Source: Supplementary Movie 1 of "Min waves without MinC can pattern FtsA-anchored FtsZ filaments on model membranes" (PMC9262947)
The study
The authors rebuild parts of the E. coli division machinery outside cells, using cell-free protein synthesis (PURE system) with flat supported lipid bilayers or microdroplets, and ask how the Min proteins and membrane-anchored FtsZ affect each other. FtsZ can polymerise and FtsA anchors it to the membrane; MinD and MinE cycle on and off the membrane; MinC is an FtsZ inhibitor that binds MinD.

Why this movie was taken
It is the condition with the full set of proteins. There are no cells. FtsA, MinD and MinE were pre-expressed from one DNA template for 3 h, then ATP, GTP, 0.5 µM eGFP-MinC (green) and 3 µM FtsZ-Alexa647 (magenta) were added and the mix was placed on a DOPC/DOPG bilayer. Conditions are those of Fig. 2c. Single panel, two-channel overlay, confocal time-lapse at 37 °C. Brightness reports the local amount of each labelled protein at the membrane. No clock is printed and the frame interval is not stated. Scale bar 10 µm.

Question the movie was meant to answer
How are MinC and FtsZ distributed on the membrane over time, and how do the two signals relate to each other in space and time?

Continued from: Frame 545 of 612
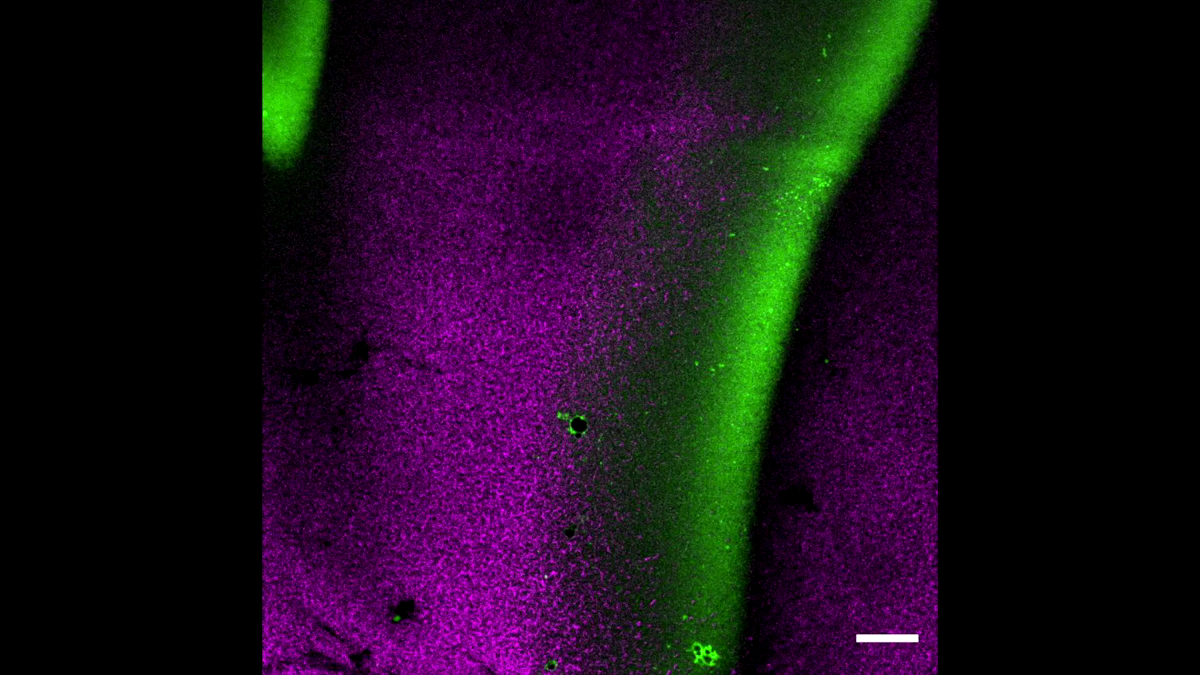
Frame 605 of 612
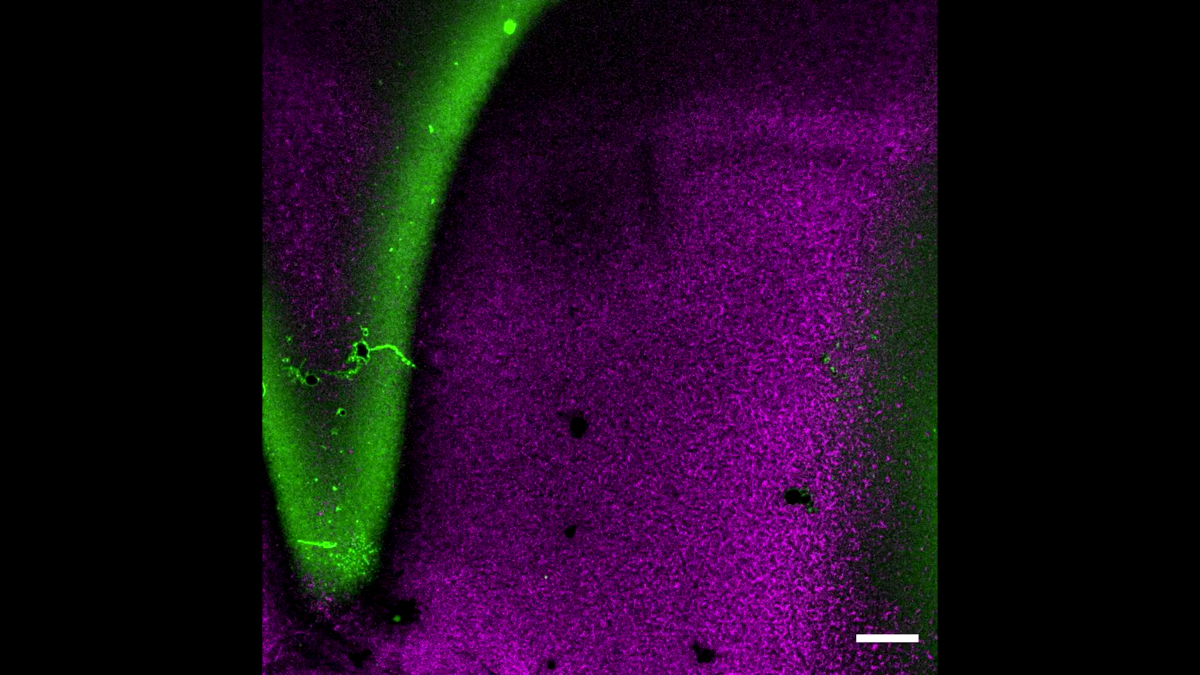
The Min system completes its sixth cycle and begins a seventh. MinD and MinE evidently still have enough ATP, but the cycle is changing: it now takes about 100 frames against 86 at the start, and the MinC bands are roughly a sixth dimmer. FtsZ shifts the other way, reaching about 25–45% more at the same sites before each wave than in the first cycles, and it does so even at equal times after MinC leaves. More FtsZ may be accumulating on FtsA, while the dimmer bands could be less bound MinC or bleaching.

The sixth rear gains about 60 µm at mid-field, near 1 µm per frame, then MinC merges with an opposing front and its closed end retreats. FtsZ survives only farther up that wedge. Dim MinC is already eroding the densest FtsZ on the opposite side.

The round patch again gains MinC early and releases it late. Its bulge advances about 8 µm per 8–10 frames, then up to 14 µm per step as it detaches. This recurrence favours a fixed local membrane property. A straight FtsZ-poor line beside it, matching an edge in the earlier MinC shelf, makes me suspect light damage from previous scanning.

The FtsZ-poor thread now carries MinC along the same course, while one spot near the lower cluster stays lit through the cycle, suggesting some trapped MinC.

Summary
MinD–ATP binds the bilayer and recruits MinC and MinE; MinE-stimulated hydrolysis then releases MinD and MinC. On this open membrane, that cycle made travelling MinC waves, with dim, graded fronts and sharp rears, already running in the first image (frame 91). Seven waves appeared by frame 605, spaced about 80–95 µm apart. Rears moved near 1 µm per frame. Each recorded image is held for 8–10 frames, so one cycle is only 10–12 images, and real time is unknown.

FtsZ, which FtsA anchors, was lost as dim MinC arrived, stayed scarce just behind the rear, then climbed without a plateau until the next front. It began to return 1–2 images (about 9–17 frames) after MinC left and was half recovered after 2–3 images at most sites. Opposing waves never passed through each other: they fused into a U whose closed end retreated (frames 143, 229, 341, 425, 529, 605). Lingering MinC bulges (frames 229, 297, 425, 605) distorted rears but later detached. Probable lipid rims and threads bound and lost MinC with each wave.

Cycling persisted but drifted. The period lengthened from 86 to about 100 frames, MinC bands dimmed by roughly a sixth, and FtsZ reached 25–45% higher levels at the same sites.

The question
MinC and FtsZ largely exclude each other and alternate on the same membrane, out of phase, as travelling waves. Frames 91 and 187 show the spatial relationship; 297, 425 and 605 show it repeating, with FtsZ recovering behind each wave. They are not exact mirror images, because membrane just behind the rear lacks both proteins.

The movie answers distribution and timing order clearly, but absolute timing only partly, without a clock. It does not establish mechanism, because MinD, MinE and FtsA are unlabelled. Companion movies narrow it. With MinDE but no MinC, FtsA-anchored FtsZ is still excluded from the Min waves, so MinC is not required for alternation; displacement by MinD has been proposed for short filaments [PMC6823393]. Without FtsA, FtsZ instead travels with the MinC waves, so the alternation depends on FtsA anchoring. Polymer structure is not resolved here.

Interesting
1. FtsZ disappears under very dim MinC, well before the dense band (frames 91, 187, 425). Either little MinC suffices, or MinD displaces FtsA-anchored FtsZ first. I am confident of the order. Titrating MinC against the MinC-free case and labelling FtsA and MinD would separate these.

2. One round patch repeatedly gains MinC early, releases it late and regains little FtsZ (frames 297, 425, 605). Straight fixed edges beside it show the same opposite pattern, which optical shading would not give. Local lipid composition or earlier light exposure could change binding there. I am fairly sure of the recurrence, but unsure of the cause. Comparing unscanned membrane, deliberately illuminated patches and varied DOPG content would test this.

3. Defect rims and threads gain MinC early, and some spots keep it between waves (frames 187, 297, 605). One spot holds a steady amount within an interval, but the amount differs from wave to wave. Curvature, exposed edges or extra membrane area might explain it. I am moderately sure of the timing. A lipid dye would identify the structures and correct for lipid amount; membranes of controlled curvature would test preference.

